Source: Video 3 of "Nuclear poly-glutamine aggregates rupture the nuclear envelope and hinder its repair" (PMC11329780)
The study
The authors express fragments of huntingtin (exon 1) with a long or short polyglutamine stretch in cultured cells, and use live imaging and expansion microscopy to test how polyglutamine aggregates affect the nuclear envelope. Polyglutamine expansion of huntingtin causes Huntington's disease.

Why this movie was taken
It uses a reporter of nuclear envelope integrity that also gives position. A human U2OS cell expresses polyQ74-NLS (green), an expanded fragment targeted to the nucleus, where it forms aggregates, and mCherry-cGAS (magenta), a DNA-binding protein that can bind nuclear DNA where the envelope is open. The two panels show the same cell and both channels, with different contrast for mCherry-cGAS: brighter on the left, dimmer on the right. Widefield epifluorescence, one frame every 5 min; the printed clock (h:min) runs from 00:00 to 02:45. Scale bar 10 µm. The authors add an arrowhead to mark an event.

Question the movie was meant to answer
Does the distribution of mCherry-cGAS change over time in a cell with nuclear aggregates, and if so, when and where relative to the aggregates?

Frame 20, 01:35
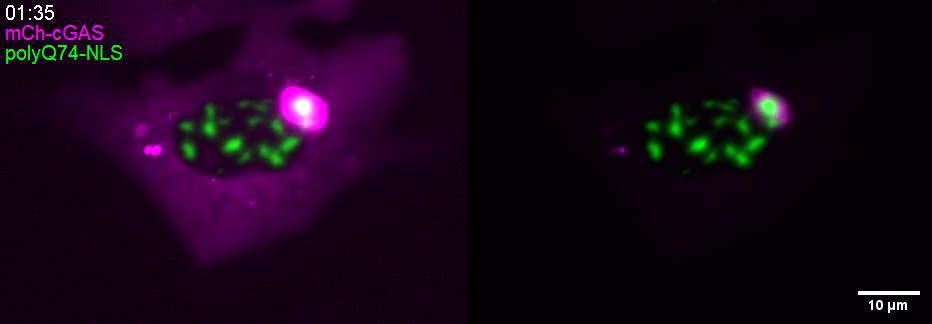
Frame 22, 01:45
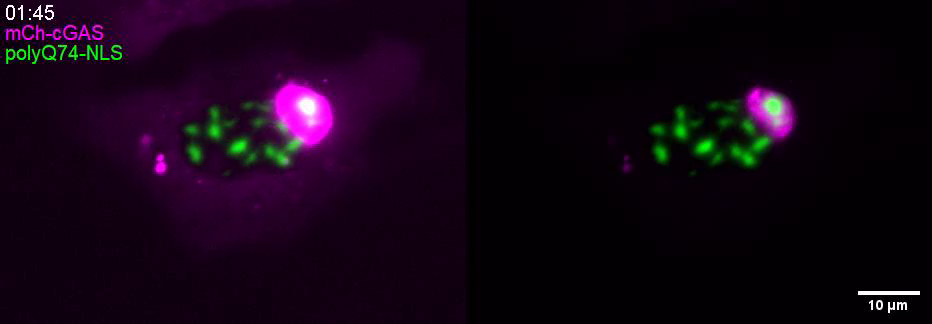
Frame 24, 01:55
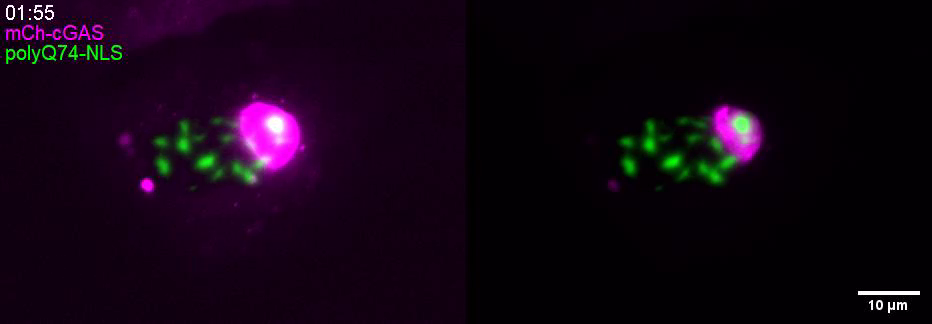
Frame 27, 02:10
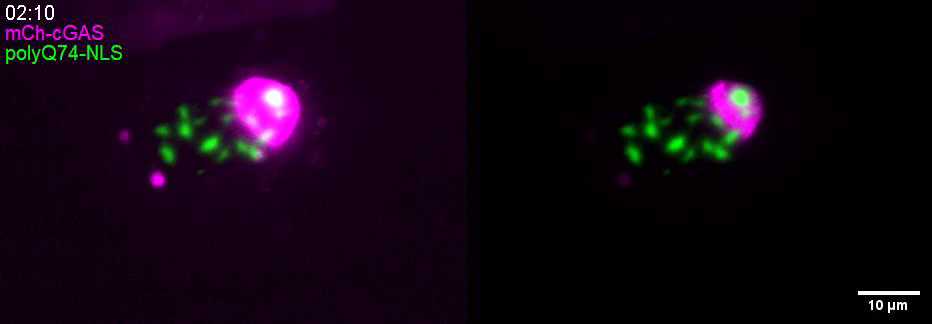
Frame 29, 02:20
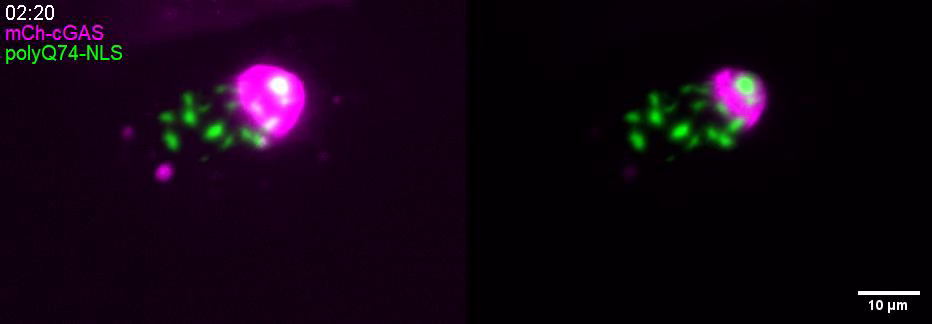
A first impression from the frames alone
Both cGAS sites arise where the nuclear outline bends sharply over an aggregate. Seen: the nucleus is not a smooth oval. From the first frames its outline has a blunt corner at the V-shaped aggregate. By 01:20-01:25 the side between that corner and the end with the largest aggregate is nearly straight, so both aggregates sit at vertices. The main cGAS entry (01:30) is at one vertex and the later small spot (01:40) is on the tip of the other. Other rim aggregates lie along gentler curves and have no clear cGAS. Known: high curvature dilutes lamina and favours rupture in other cells. Inference: an aggregate may be dangerous mainly when it props the envelope into a sharp bend, which would explain why only some rim aggregates coincide with a breach. Alternatively, the corners come from cytoskeletal pull and the aggregates merely sit there.

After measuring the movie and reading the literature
Nuclear bends alone do not pick rupture sites
In one cell both places where a DNA sensor entered the nucleus lie near bends over protein aggregates, but an equally sharp, aggregate-bearing end stayed sealed and the first signal appeared inside the outline, so a bend over an aggregate does not by itself explain the rupture.

A cell with nuclear polyQ74 lets the DNA-binding protein cGAS into its nucleus at one aggregate; a smaller cGAS spot then appears at a second. The first reader saw both aggregates at corners of the outline and proposed that a sharp bend over an aggregate makes it dangerous.

The deciding test, many nuclei in 3D with lamin B1, cannot be run here. In this one cell the evidence goes mostly against the claim. Of three aggregate-bearing bends, two got cGAS. The third, the left end, is as sharp as the main site (0.30-0.31 vs 0.29 per um) and stayed sealed. The rim beside V is gentler than beside the two left-end aggregates in 14-15 of 18 frames. The earliest cGAS is not at the vertex but on the inboard flank of the aggregate, 3.8 um from the vertex and 2.4 um from the nearest, flat rim; the published still shows the same off-side focus. The bends do not clearly sharpen before rupture. Widefield cannot place the hole in depth, and cGAS marks reached DNA, so the inboard focus weakens the vertex idea without disproving it.

The shape description itself is partly right: there is a bend at V (79th percentile), a sharper end at the largest aggregate (98th), and a nearly straight side between. The V spot is a real separate maximum, though perhaps cGAS spreading from the first hole.

In the other movies, 3 of 3 have events near a curved nuclear end, so curvature may contribute. But 2 of 3 spare a sharper opposite end, and in the third the first bleb is over 4 um from any segmented aggregate. That last point also counts against my own account for that cell. In supplementary stills, several breached aggregates project inside the outline.

My best account for this cell is lamina damage at an aggregate that is large and touches the envelope, plus load on the nucleus. The breached aggregates are the two largest and the two closest to the rim, but two sites cannot separate size, contact and bend. The paper shows lamina gaps at nuclear aggregates and fewer ruptures under a myosin inhibitor; the cause in this cell is inferred.

Lamin-B dilution and rupture at curved nuclear poles are already published (PMC8928808). Reviewer and authors discussed membrane curvature at fibrils; all figures were viewed and none plots outline curvature.

Verdict: bends real, pairing selective, causal reading not supported.

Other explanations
1. High curvature dilutes the lamina and contributes to site choice (about 35% as a real contributor; not exclusive). FOR: main site at one of the two sharpest stretches; 3 of 3 other movies have events near a curved end; PMC8928808 shows lamin-B dilution at poles incl. U2OS and mostly polar rupture. AGAINST: left end here as sharp and spared; V2 opposite end 0.38-0.39 vs 0.25 /um at the site, spared; V4 opposite end also sharper, spared; ruptures 1 and 2 in Fig S2B and the site in Fig S2F project inside the outline.
2. The aggregate props the envelope into the bend (about 5%). FOR: aggregates sit at both bends; fibrils protrude through lamina gaps (Fig 4E). AGAINST: no clear sharpening; equal left end lacks a large aggregate; V1 bends and blebs without one.
3. Cytoskeletal pull makes the corners and aggregates merely sit there (about 30% as cause of the outline; not exclusive). FOR: the cell edge forms points while the nucleus rotates; blebbistatin reduces ruptures. AGAINST: no actin label, so untested.
4. The V spot is not a second breach but cGAS spreading from the first hole (about 40%). FOR: it appears as the front reaches V's right arm (98 at f21). AGAINST: separate maximum with a dip.
5. 2D projection artefact in the outline: cannot be excluded.

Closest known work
PMC8928808 (passages opened) is nearest: highly curved nuclear poles lose lamin-B and are the main rupture sites, incl. by mCherry-cGAS in embryonic hearts. Same: curvature-rupture link, reporter, lamin-B dilution in U2OS. Differs: no aggregates.
PMC11329780 (source, opened): cGAS at aggregates, lamina gaps, several sites per nucleus, myosin dependence. Differs: no outline curvature.
PMC2593798 (passages opened): juxtanuclear huntingtin aggregates dent the lamina without an overt gap; nuclear aggregates give no lamin B1 abnormality. Differs: fixed cells, no rupture assay.
PMC12302533 (abstract opening only): substrate nanocurvature ruptures nuclei.
PMC13761373 (abstract opening only): blebs mostly precede ruptures.
Left as new: only the untested idea that bend and aggregate contact act together.

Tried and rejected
Green bleed-through as the V spot: rejected, other bright aggregates stay dark in red. Automatic left-panel cGAS centroid at frame 19: rejected, it fell in cytoplasm; replaced by the right-panel peak. Panel offset 466 px checked (r = 0.998). Smoothing 0.97 vs 1.61 um: V vs left-top aggregate flips (0.152 vs 0.150; 0.132 vs 0.142), so V is not separable from an unbreached aggregate. Automatic V1 second-bleb position gave 30-70th percentile because the outgrowth mask merged with a strip of lower rim; frames show the bleb at the corner, so that number is unusable rather than support. Automatic V4 scar position (78th percentile) landed inside the nucleus and is rejected; V4 uses the end seen in a check and rim peaks in a check.

